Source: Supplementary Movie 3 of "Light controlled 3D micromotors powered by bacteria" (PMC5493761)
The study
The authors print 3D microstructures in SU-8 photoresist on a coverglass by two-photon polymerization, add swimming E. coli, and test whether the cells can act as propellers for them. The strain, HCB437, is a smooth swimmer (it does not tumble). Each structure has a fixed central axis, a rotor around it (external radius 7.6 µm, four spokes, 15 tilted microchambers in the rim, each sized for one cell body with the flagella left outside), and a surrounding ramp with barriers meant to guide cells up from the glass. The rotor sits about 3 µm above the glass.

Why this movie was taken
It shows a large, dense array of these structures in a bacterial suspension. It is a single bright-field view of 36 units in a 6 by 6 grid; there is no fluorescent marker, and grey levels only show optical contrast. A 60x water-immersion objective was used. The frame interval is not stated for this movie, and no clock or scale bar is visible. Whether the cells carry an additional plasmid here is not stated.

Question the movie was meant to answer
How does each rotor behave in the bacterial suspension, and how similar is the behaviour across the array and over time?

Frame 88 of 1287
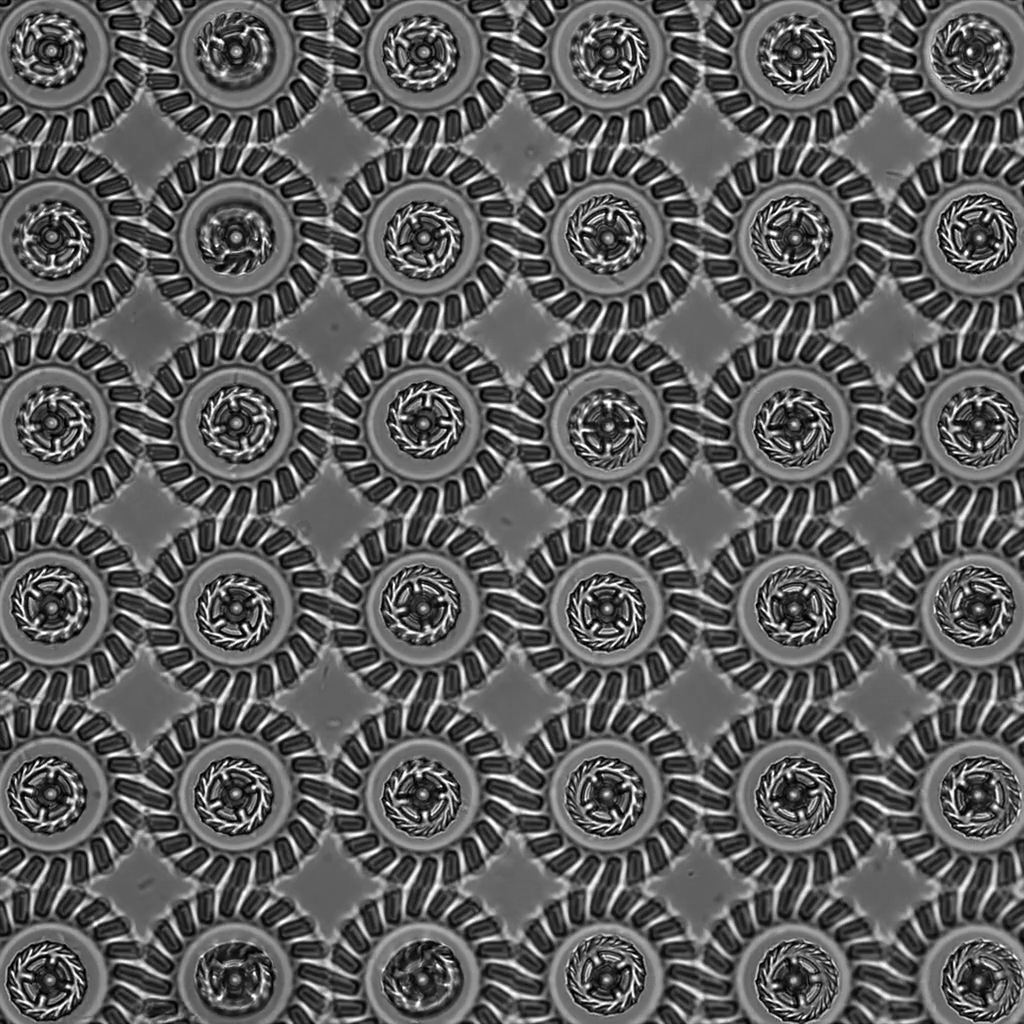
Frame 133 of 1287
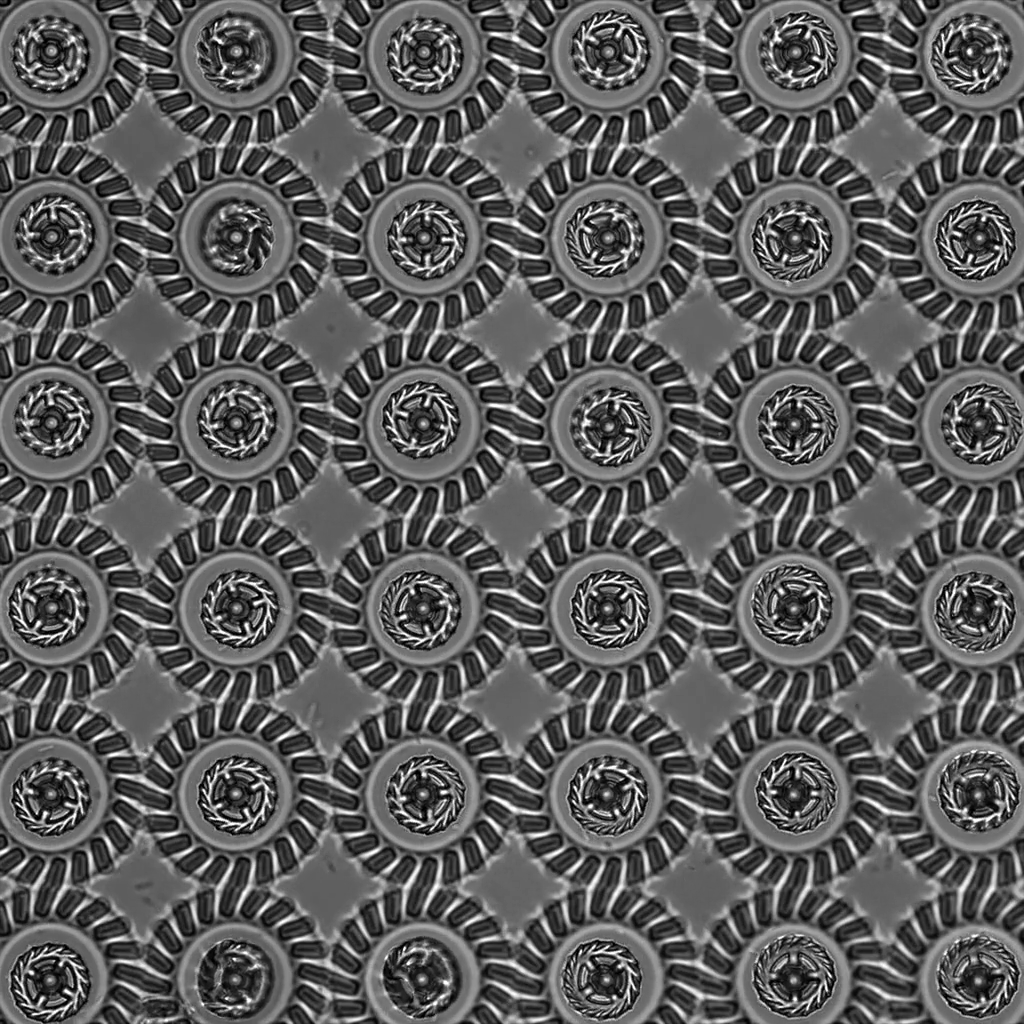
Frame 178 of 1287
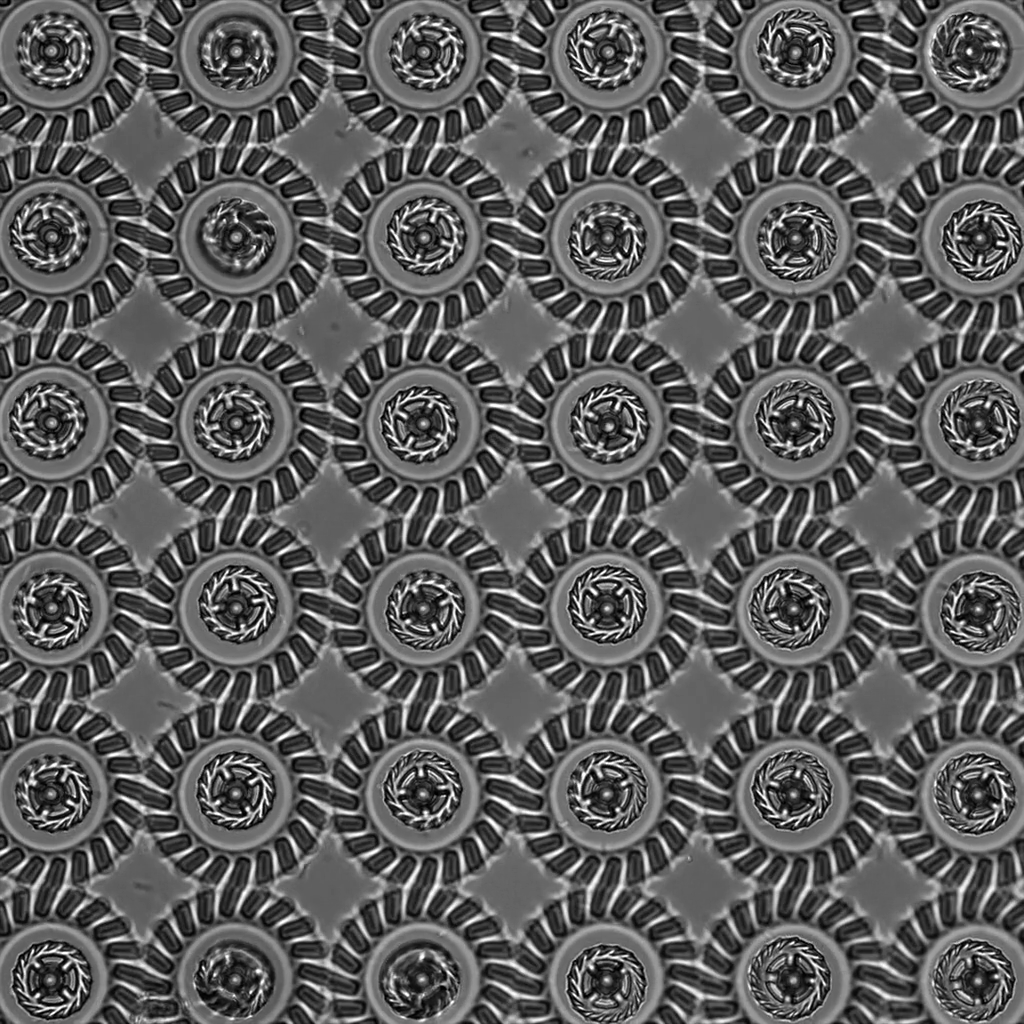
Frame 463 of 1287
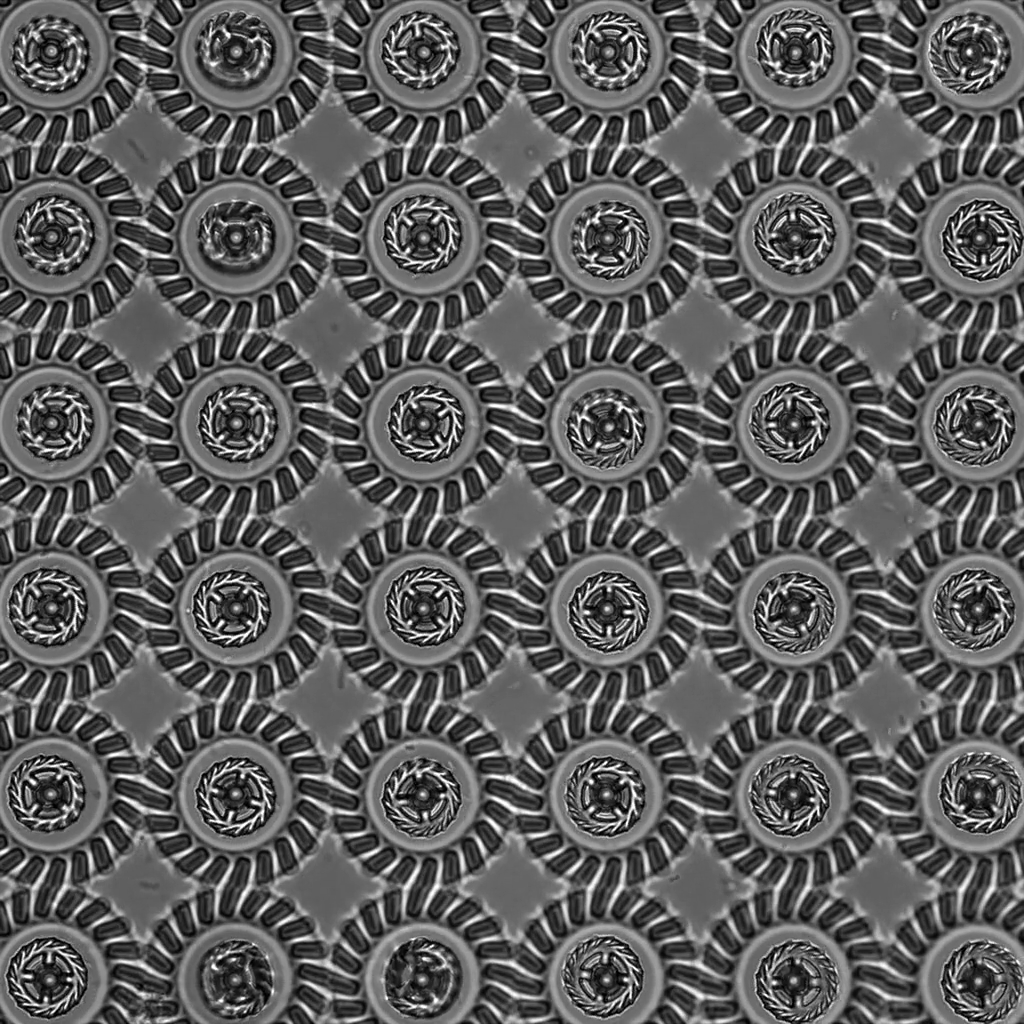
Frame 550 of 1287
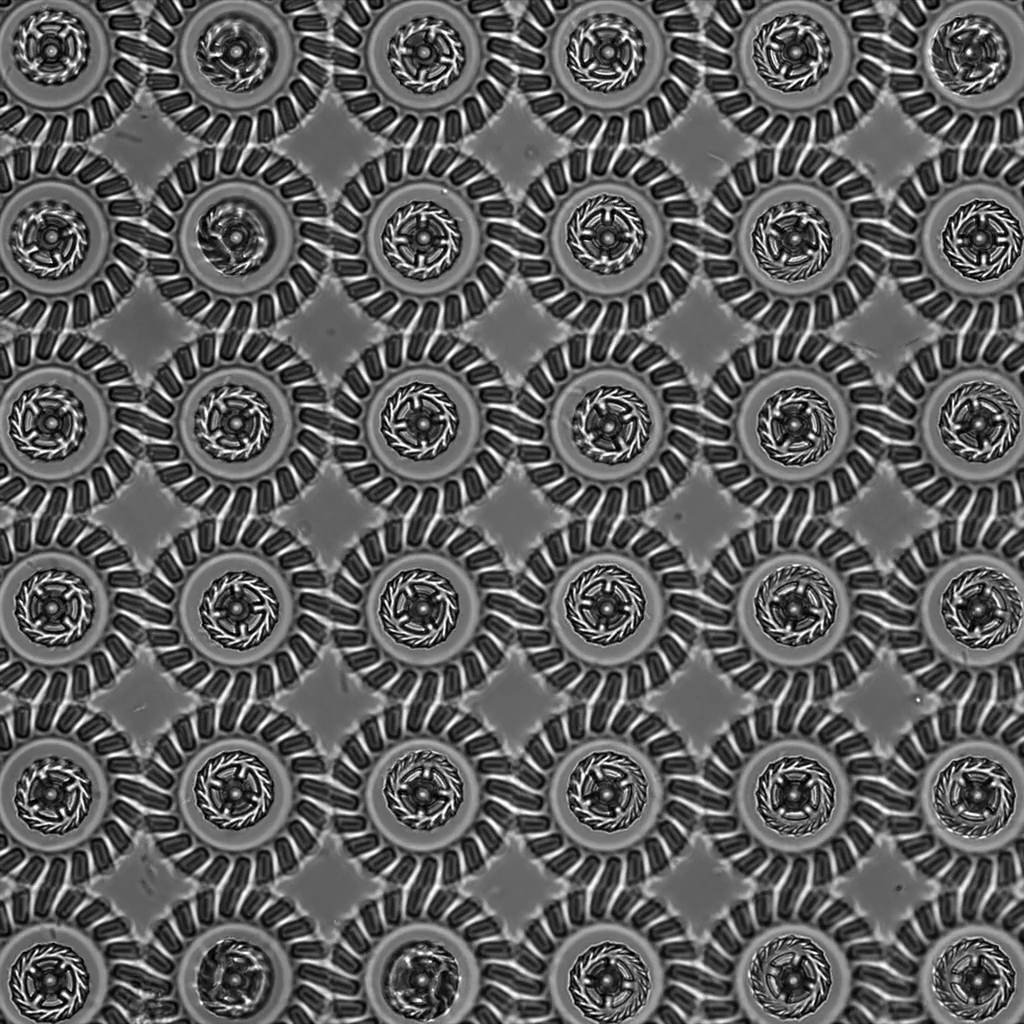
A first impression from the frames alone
A reversible slowdown is accompanied by the lean sliding around the rim. Seen: this rotor drops from about 2.1 to 1.6 degrees per frame after frame 330, dips again near 440, then recovers, while its lean shifts relative to the rim. Elsewhere the strong leans stay fixed to the rotor. Inference: the rotor may have slipped from one seating on its axis to another, changing friction and then settling. An extra cell or particle caught between rim and ramp would look similar. Because the speed recovers, this may be a near-jam, intermediate between smooth running and the two permanent stops.

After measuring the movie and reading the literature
One bacterial micromotor nearly stops, then recovers
One of 36 tiny rotors driven by swimming bacteria shifted its off-centre position, slowed in three dips to a near stop while losing its tilt, then ran again at about nine tenths of its former speed; why is untested.

The cause of this event could not be tested: the movie has no fluorescence to count cells and does not resolve the hub's contact with its post. What follows separates what was seen from what is inferred.

Each rotor is a loose ring on a post, pushed by bacteria held in its rim. I tracked angle, centre and rim focus of all 36. In most, the off-centre direction turns with the rotor, as expected if uneven cell loading holds one side of the hub against the post; the authors mention such a force.

One rotor, fourth row and third column, nearly stops and recovers. Corrected for dropped frames, it runs at 2.12 deg/frame before frame 265, dips near 355 and 391, decays to 0.21 at 454 and is at 1.94 one sample later. This is 1 of 36 rotors here and 0 of 16 in Movie 1. The array median is unaffected. Recovery is to about 90%, later 95%, so 'reversible' is only roughly right.

The off-centre direction begins to slide near 304-313 and the lean to turn near 334, before the first dip; a focus disturbance at 265-345 makes that onset uncertain. The lean collapses during the deepest dip: the blurred arc at 424-442 is sharp by 448-457. The offset keeps sliding until about 640, after speed has recovered, and some lean returns near the end.

Several measurements go against a simple link. Three other rotors slide about 100-130 deg without a near-stop, contradicting the first reader: one slows slightly, one is unchanged, one speeds up. Lean changes as large occur in other rotors without a near-stop. In Movie 1 one rotor slides and tilts after a shallower dip, one dips during a smaller slide, one dips well before its slide, and two slide without a marked dip. The proposed kinship with the two permanent stops is unsupported: neither shows a clear precursor and one stops while tilted.

I judge a reseating with a brief catch the likeliest reading (50%), ahead of a hidden cell or debris (25%) and a changed cell load (20%). The refocus overlapping the slide, and one rotor stopping as it ends, are noted only.

The paper captions the movie as smooth and uniform and does not report the event; its Fig 2a shows this array, Fig 4 another. It was the only paper opened; searches covered abstracts only. What remains is one real mechanical exception of an ordinary kind.

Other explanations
1. Free cell or debris caught under or beside the rotor (about 25%). For: deep transient arrest and release; a small object lies near the lower right rim at 382-394. Against: nothing visible at the rim in the deepest stall; anything beneath would be hidden. This cannot be excluded.
2. Change in captured cells altering side force and torque (about 20%, or as trigger). For: off-centre direction is rotor-fixed in most rotors, as the paper's net-force remark implies; the lasting 5-10% loss is near one cell's share (1.2 of 17.8 r.p.m., 6.7%). Against: one cell lost does not give a 90% drop with recovery in one sample. Occupancy untested.
3. Imaging artefact (below 5%). Refocus and dropped frames are real but array-wide; visible spokes slow at 445-454 while the array median does not.

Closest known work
PMC5493761 (source; the only paper opened): same device; already proposes that net force keeps rotor on axis and may raise drag. What is left as new: one observed near-stop with recovery, and off-centre direction sliding within the rotor. PMC5027382 (not opened; abstract only): tilted loading modulates stick-slip between PMMA blocks; similar idea, no rotor or bacteria. PMC10336088 (not opened): optically driven free micro-rotors without axle. PMC9391431 (not opened): ratchet gear on vibrated beds, no bacteria. Searches in checks found no match, but cover titles and abstracts only.

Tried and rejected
Spoke fourth-harmonic phase as speed measure: unstable in tilted rotors, replaced by full-pattern cross-correlation. Median-centred offset: biased, replaced by circle fit. Lean direction after about 484: unreliable, lean too weak. r1c6 offset fit failed (radius 23.8) and r2c1's 248 deg jump was not counted because its offset direction becomes ill-defined when small; r2c2 (97 deg) and r6c2 (90 deg) not counted because their offsets are under about 1 pixel. Common lab angle for the dips: contact at about 268, 308 and 27 deg, so no single fixed obstacle. Lean-strength change as a marker: not unique. Precursors before the two stops: none clear. Not runnable: occupancy (no fluorescence), hub contact, finer timing (every third frame kept), tracking of Movie 2 (no calls left).

